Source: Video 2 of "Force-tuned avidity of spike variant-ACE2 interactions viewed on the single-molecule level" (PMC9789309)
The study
The authors use high-speed atomic force microscopy (AFM), single-molecule force measurements and molecular dynamics simulations to study how Spike trimers of different variants move and bind ACE2.

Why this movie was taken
It is part of the basic description of Spike without ACE2. One purified, soluble Spike trimer ectodomain (Wuhan-1 reference strain, prefusion-stabilised, made in HEK cells) lies on mica in buffer. No cells and no fluorescent marker are present; the colour scale is AFM height, normally brighter for higher. Left: AFM image. Right: same image with manually tracked points and their accumulating paths. Red, green and blue are probably the three receptor-binding domains (RBDs) and cyan the central domain, but there is no colour key. The paper is inconsistent on whether this movie shows the molecule sideways or stalk-perpendicular ("downwards"); three outer tracks suggest the latter. 154 ms per frame; 90 frames, 0 to 13.706 s. Scale bar 20 nm. Horizontal streaks can come from line scanning.

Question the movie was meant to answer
Do the parts of a single Spike trimer change position over time, and if so how and how far?

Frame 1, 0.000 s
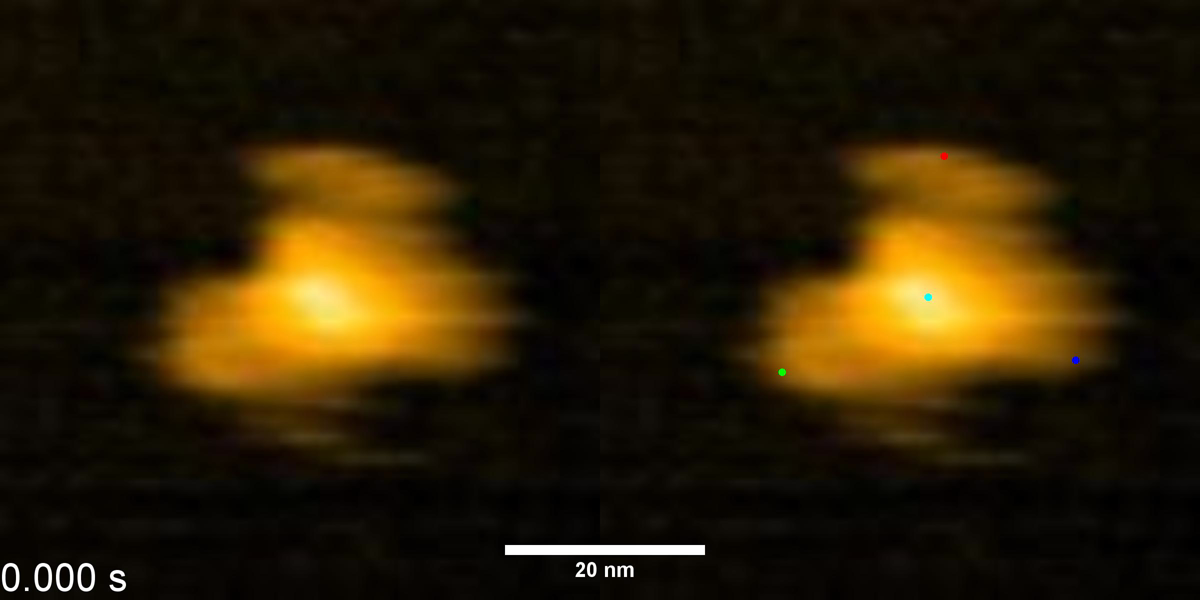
The Spike trimer here is the machine SARS-CoV-2 uses to enter cells, stripped of its membrane anchor. In each protomer, S1 carries an N-terminal domain and a hinged receptor-binding domain (RBD), while S2 forms the central fusion core. Structural work shows that RBDs switch between "down", with the ACE2 site largely buried, and "up", with it exposed. Stabilisation in the prefusion form should block S2's refolding but leave the RBDs able to move. With no ACE2 present, the movie asks how far thermal motion alone carries these parts.

At the start the trimer sits splayed on the mica, with a tall central domain and three lower lobes about 14–16 nm from it, spaced roughly a third of a turn apart. That arrangement favours a view along the three-fold axis. In later work with this assay, the trimers chosen for tracking lay stalk-up with all three RBDs touching the mica (PMC13528683). Here that would make the tall centre the stalk end of S2 and the lobes RBDs, perhaps blurred together with neighbouring N-terminal domains. One lobe is divided from the core by a lower band, as if extended on a flexible linker, although movement between scan lines could also produce that gap. The outline is over 30 nm wide, larger than cryo-EM structures, probably through spreading on the surface, tip broadening and motion. Height alone cannot yet distinguish up from down RBDs, and one frame cannot show motion.

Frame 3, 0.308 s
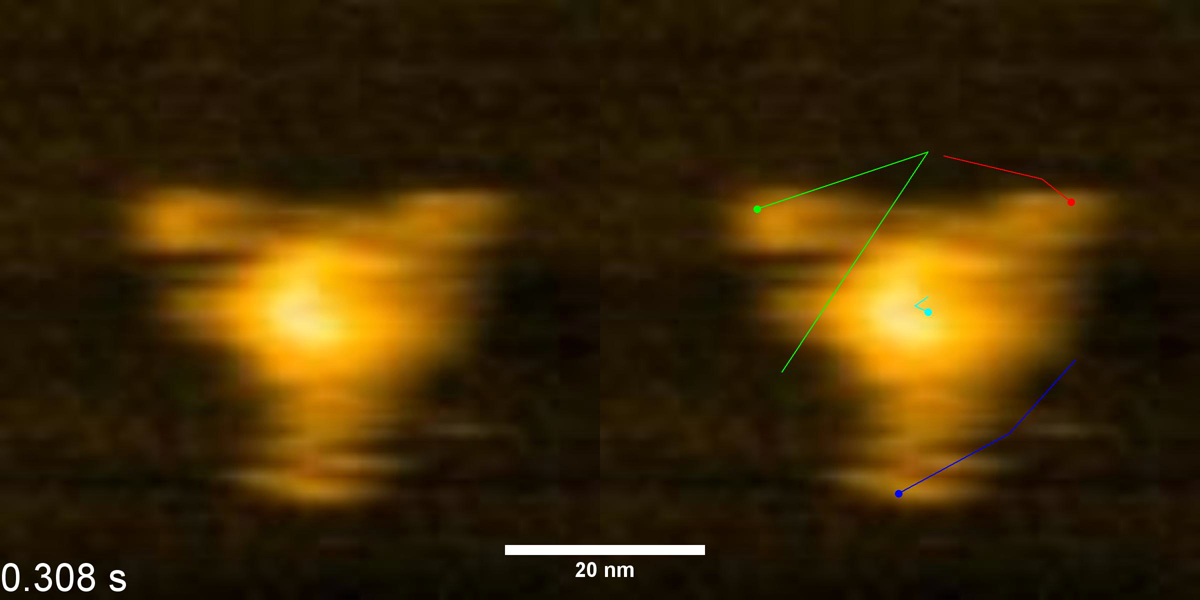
The trimer's outer domains are moving much more than its core, showing that tethered S1 parts rearrange within one 154 ms frame without ACE2. The core track shifts only about 1.5 nm per frame, while the lobes make steps of roughly 4–26 nm. By 0.308 s the lobes have spread into a Y, about 18–20 nm from the core, farther than at the start.

All three end up turned clockwise around the core by about 45–75°. Such a shared turn could mean that the whole trimer pivots on its axis, with RBD hinging and linker stretching added, but three independent lobes would also agree in direction fairly often by chance. Thermal energy is the likely driver, though pushing by the tip could contribute.

The largest track takes an odd detour at 0.154 s, across to the neighbouring lobe and back. A small projection remained on its original side then, at about the position expected for smooth turning, so that excursion may be a mistaken lobe identity or an N-terminal domain. Neither up–down switching nor S2 refolding can be read from this.

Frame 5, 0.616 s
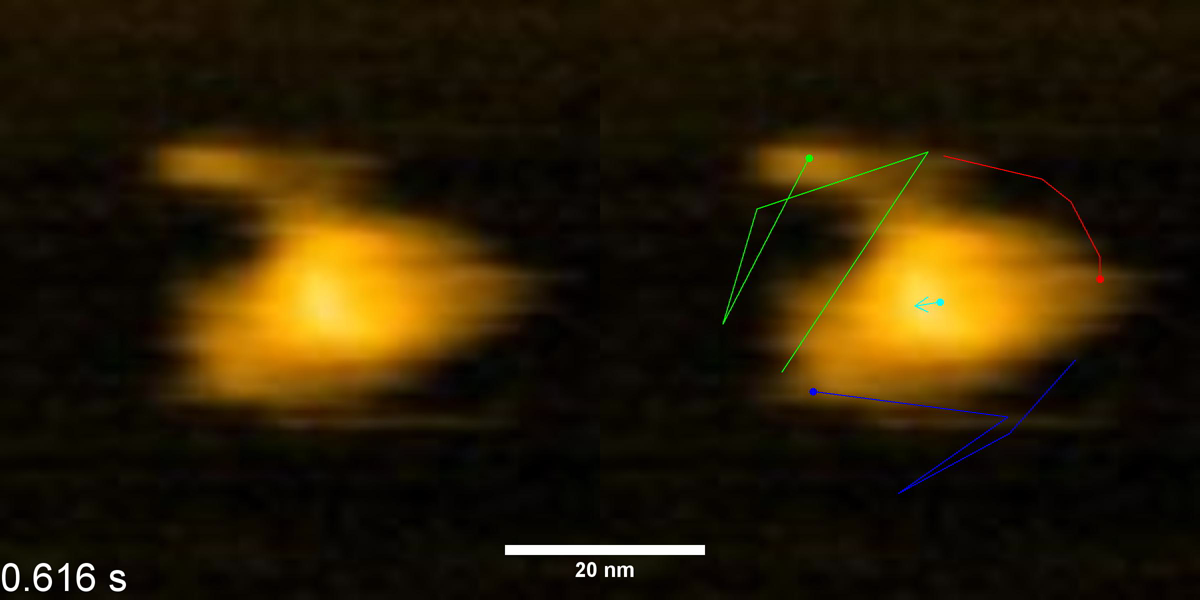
The trimer's S1 lobes now move out of step, so much of this motion must be internal flexing about the hinges and linkers. Over the first 154 ms two lobes swing back counterclockwise by roughly 35–50° while the third continues clockwise by about 20°. Over the next, all three go clockwise, but by very unequal amounts, about 7° to 95°. That argues against whole-trimer pivoting as the main motion, since a rigid body would turn all lobes equally.

The threefold spacing is lost: one lobe still reaches about 19–20 nm from the core on a narrow neck, while the other two lie closer, about 16 nm out, and partly merge with it. The core shifts only 1–2 nm per step and stays tallest, suggesting S2 remains a compact anchor.

On a virus, such independent reach could help RBDs find ACE2. The 12–20 nm jumps rival the spacing between unlabelled lobes, however, so swapped identities remain possible, and retraction does not establish a "down" RBD.

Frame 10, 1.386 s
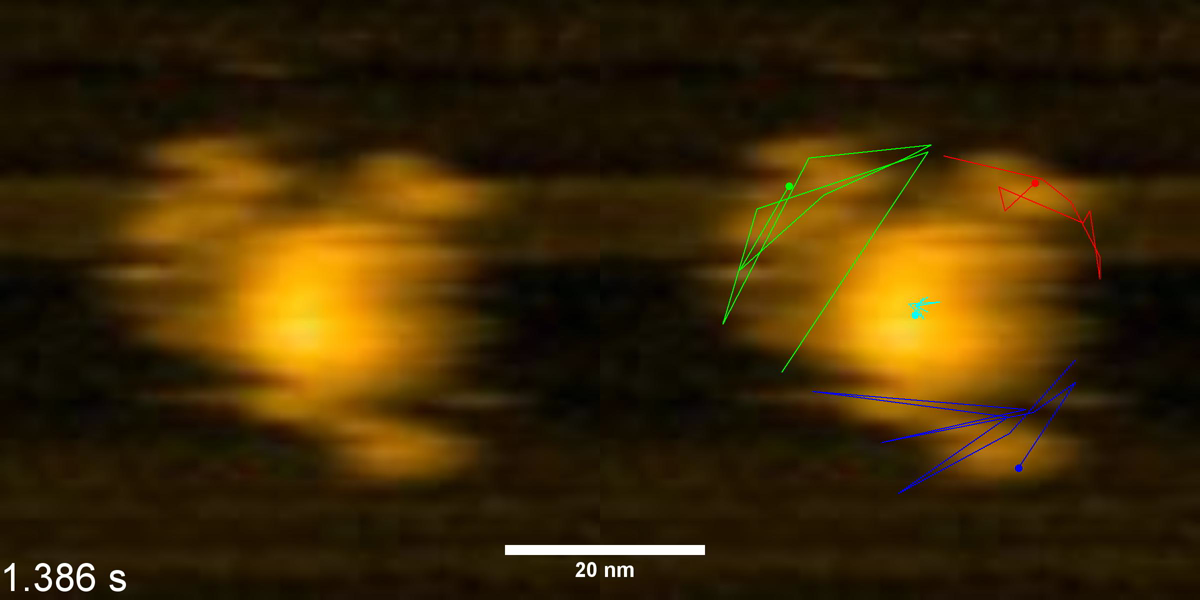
The trimer's S1 lobes now look like tethered domains fluctuating within limits. One lobe swings about 90° counterclockwise over three frames, then partly returns: it covers roughly 45 nm of path but ends only 3–4 nm from its starting point. The lobe next to it creeps counterclockwise by about 40°. No shared rotation continues, which favours thermal flexing at hinges and linkers over pivoting of the whole trimer.

Reach is reversible too. At 1.232 s one lobe lies only 12 nm from the core, almost merged with it; by 1.386 s all three stand about 18 nm out, unevenly spaced and partly separated by lower gaps. The core moves 1–3 nm per step and stays tallest, consistent with an intact S2.

The third lobe's leaps of 15–21 nm from side to side are less secure. Its earlier 95° swing is immediately undone, so the tracker may be alternating between an RBD and an N-terminal domain. Scan-line height offsets prevent an up/down reading.

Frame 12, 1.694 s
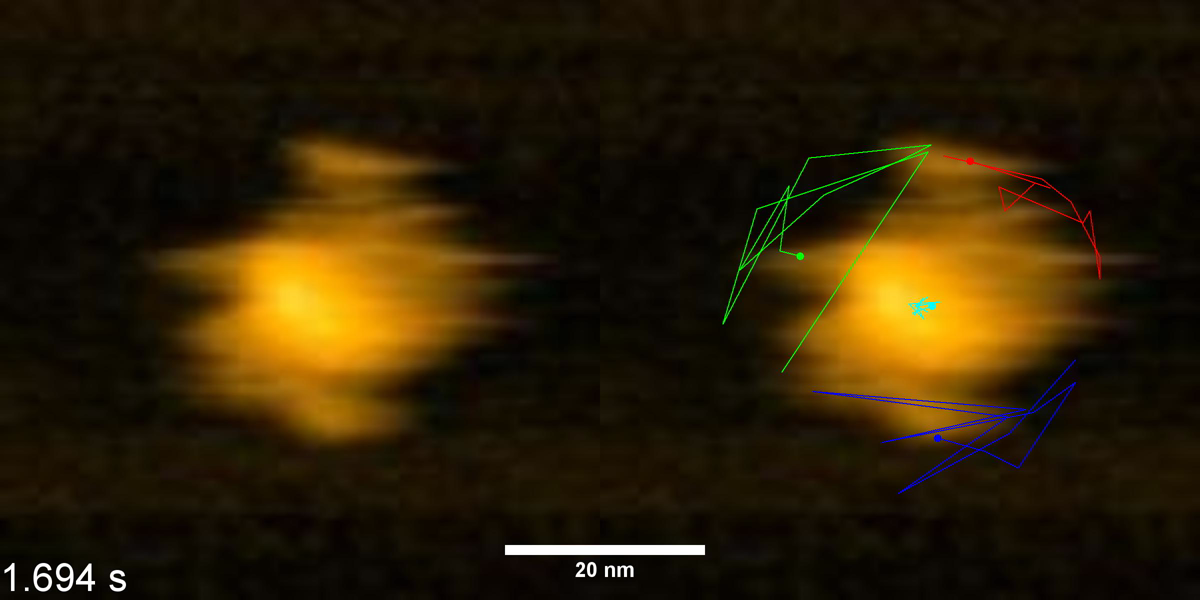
The trimer draws its S1 lobes inward over this interval, passing from an open Y to a compact form, most simply explained by thermal flexing back about hinges and linkers. All three lobes stood about 18 nm from the core; by 1.694 s they lie only 13–15 nm out. Two have come in by 1.540 s, while another stays near 18 nm and retracts only in the next frame, so the lobes do not contract in concert.

Their turns differ too: the late-retracting lobe and one neighbour swing counterclockwise by about 25°, the remaining lobe clockwise by about 30°, which rules out a simple rigid pivot. The clockwise lobe now moves in 4–5 nm steps, small enough to follow more securely.

The marked core moves 2 nm or less per frame, but its highest point moves about 3 nm over the two frames and ends about 4 nm from the marker. If the stalk points up, its tilting would best explain this, though scan noise is possible, so the core's peak alone does not report the state of S2. Compact need not mean RBD "down".

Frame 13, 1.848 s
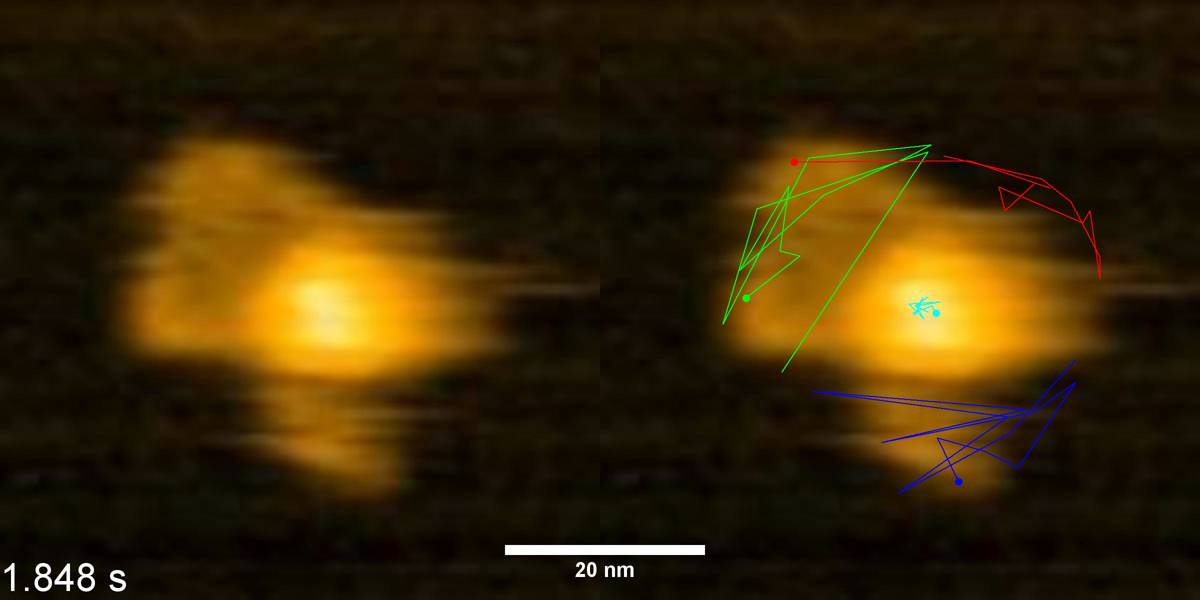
The trimer opens again within a single frame, so the compact form was a brief visit, as expected for S1 domains fluctuating thermally on flexible connections. All three lobes move outward, from 13–15 nm to about 17, 19 and 21 nm from the core. They also all turn counterclockwise, but by roughly 5°, 16° and 58°. A small whole-trimer turn may contribute, but most of the largest swing must be internal or a tracking error.

That swing brings two lobes to only about 40° apart, joined by a broad, lower shelf, while the opposite side has no tracked lobe. Neighbouring S1 domains may be crowding together there, perhaps with an N-terminal domain filling the shelf. The 18 nm jump nearly matches the earlier spacing between these lobes, so identity remains uncertain.

The core's peak returns to its marker, so its previous offset was transient and no sign of S2 refolding. The core also looks taller, which could mean that the stalk stands more upright, or could be line-to-line height error.

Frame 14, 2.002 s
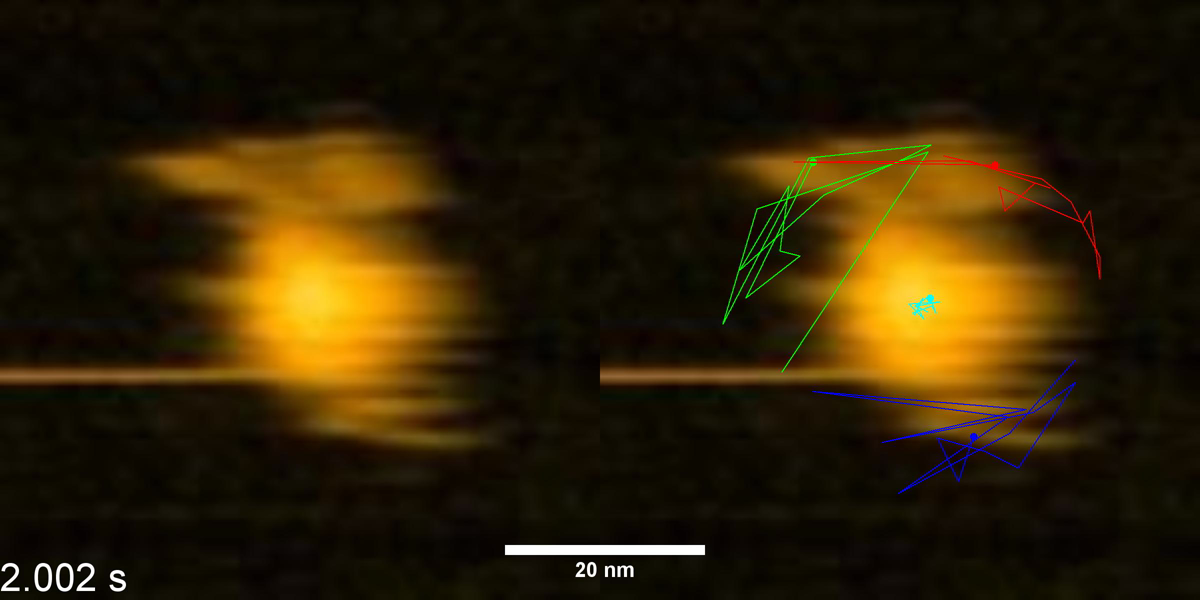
The trimer's S1 domains rearrange again within one frame: the broad shelf beside the core disappears, so any crowding of neighbouring lobes there was brief. One lobe returns about 70° clockwise, in a 20 nm step that nearly cancels its previous swing, and its neighbour turns about 45° the same way. The third moves about 10° counterclockwise and retracts from 17 to 15 nm, so whole-trimer rotation alone cannot explain the change.

The neighbour now sits within 2 nm of the spot the first lobe just left. Two domains may have moved in succession, but perhaps one domain stayed put, its label changed, and another S1 domain folded in against the core. The loss of the shelf shows real rearrangement; these individual paths remain uncertain.

The retracting lobe appears as broken streaks, probably because it moved while being scanned. The marked core shifts under 2 nm; its lower peak could reflect stalk tilt or height error, without implying S2 refolding.

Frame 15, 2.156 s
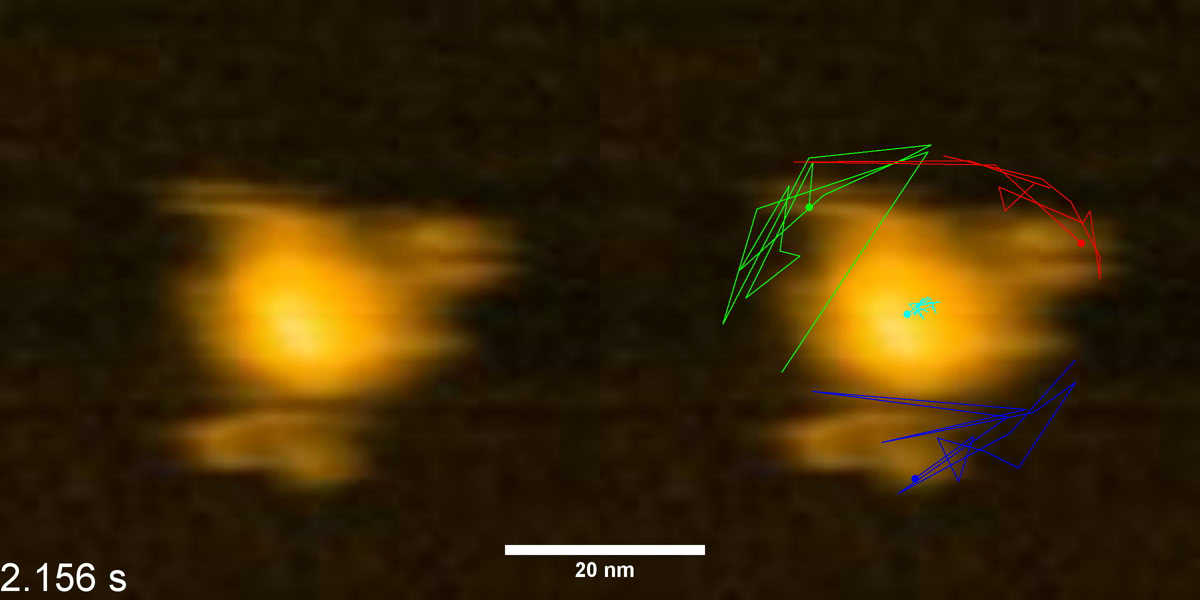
The trimer's S1 domains separate again, as expected for tethered parts fluctuating independently. The two lobes that shared a low band beside the core part company: one swings about 43° clockwise and reaches out from 15 to 19 nm, while its neighbour keeps its bearing but retracts from 18 to 15 nm, nearly merging with the core. The third turns about 14° clockwise and extends to 16–17 nm. Spacing returns close to threefold, but such unequal turns and reaches exclude a rigid pivot alone.

The swinging lobe is back within its earlier arc, so its excursion at 1.848 s was either quickly reversed or mistracked. The third lobe, broken streaks before, is now a broad patch beyond a low gap, with its marker near one edge; perhaps an RBD and N-terminal domain lie together there.

The marked core shifts almost 3 nm, with its peak moving similarly, so slight sliding or tilting of the whole trimer probably contributes.

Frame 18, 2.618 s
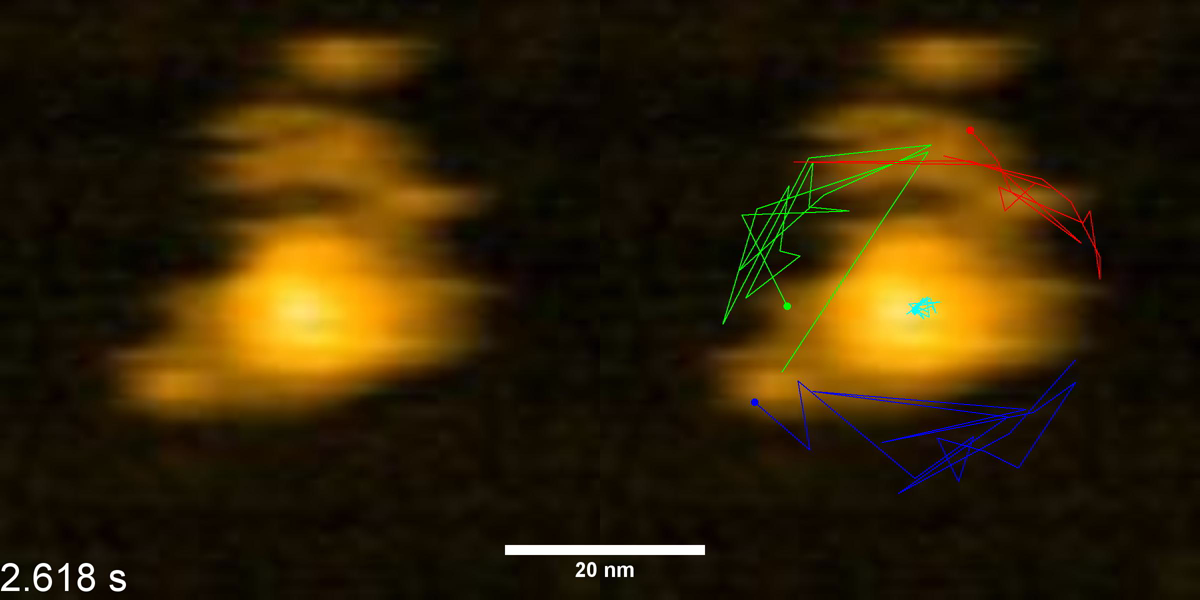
The trimer passes through two more shapes, compact and then three-armed, before becoming lopsided, as expected if S1 domains fluctuate on flexible tethers without a preferred cycle. At 2.310 s the lobes lie 12–15 nm from the core; one frame later they stand 17–21 nm out, two as rounded heads on lower necks. These necks support real tethered extension, beyond scan noise.

One lobe turns about 50° counterclockwise in shrinking steps, making its path believable. Another jumps about 60° clockwise in the first frame, but its marker had sat at the edge of a broad patch, so the true turn is probably smaller.

By 2.618 s the third lobe's marker has retracted from 21 to 13 nm, where no separate lobe stands out. That domain may have folded against the core, or joined the broad patch above it. A further untracked patch, about 25 nm from the core, could be an overextended S1 domain, one caught moving between scan lines, or separate material. The core marker moves at most 2.5 nm per frame. Its highest point jumps almost 5 nm at 2.310 s and returns, probably through stalk tilt or line noise, and the core remains tallest, giving no sign of lasting S2 change.

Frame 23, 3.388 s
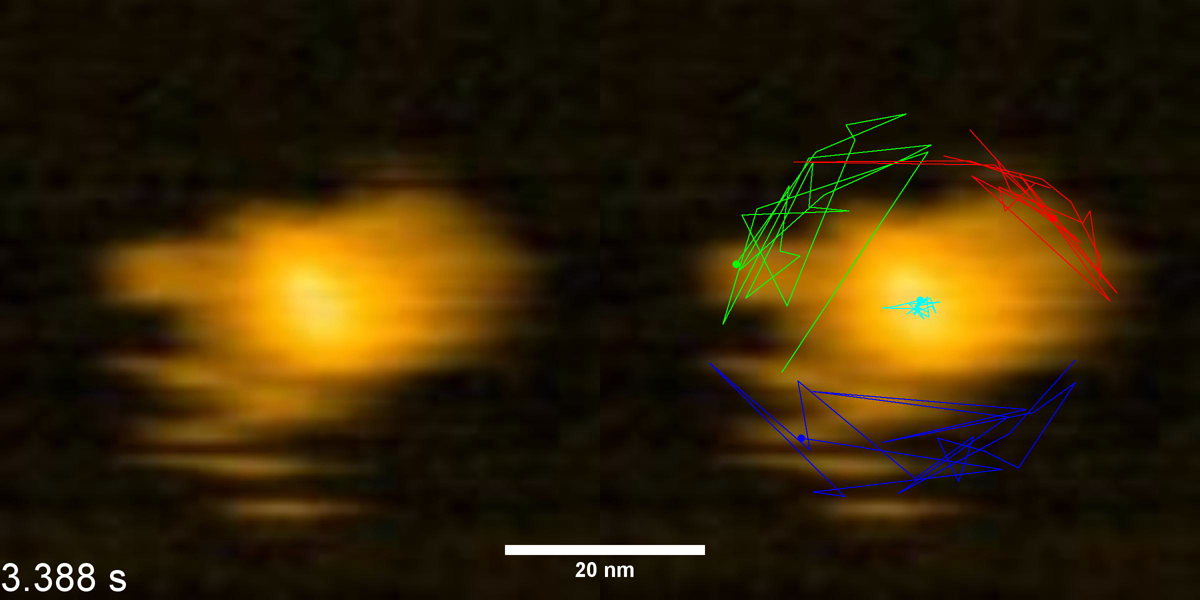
The trimer keeps reshaping through tethered S1 motion, and once all its lobes turn together. By 2.772 s the distant patch is gone and two tracks have turned about 68° clockwise. The lobe above the core stays put but changes marker, so much of that turn is probably relabelling, and the 13 nm "retraction" I reported just before is doubtful.

At 2.926–3.080 s one lobe stretches into a streaked arm while the core shifts about 4 nm the opposite way, its largest step so far, then creeps back over three frames. The trimer may be tilting or sliding as its mass redistributes, although both changes lie along the scan lines, so tip drag could contribute.

At 3.234 s all three lobes turn counterclockwise, by about 33–60°. This could be a brief pivot, but three independent lobes would agree in direction in about one frame in four. The next frame breaks the pattern: one lobe continues about 50°, while another reverses about 75° and appears as broken streaks, probably moving during scanning. The third merges into a broad shoulder. The core's recovery gives no sign of lasting S2 change.

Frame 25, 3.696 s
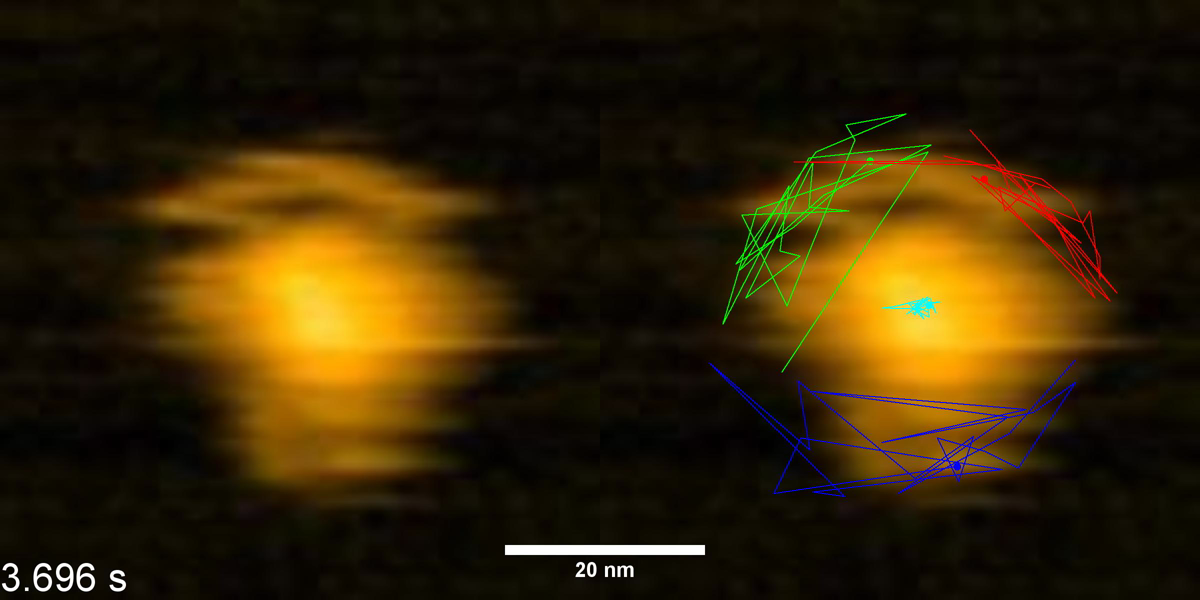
The trimer keeps flexing through its S1 domains, with one lobe almost detaching from the core in outline and then rejoining it, as a tethered domain can. At 3.542 s this lobe is a separate low patch beyond a gap. Its marker reaches about 24 nm, but it lies near the patch's outer edge, so 20 nm is probably nearer the domain's true reach. By 3.696 s the lobe has swung about 50° counterclockwise and forms a broad stub continuous with the core.

The other two lobes converge: one turns about 20° and then 40° clockwise, the other about 60° counterclockwise in the last step. These opposite turns exclude whole-trimer pivoting alone. Their markers end about 12 nm apart on a thin, streaked arc separated from the core, perhaps two S1 domains moving during the scan. The 16 nm jump of the second lobe is less certain, since some shoulder remains near its old position.

The core marker barely moves, so these rearrangements need no lasting S2 change.

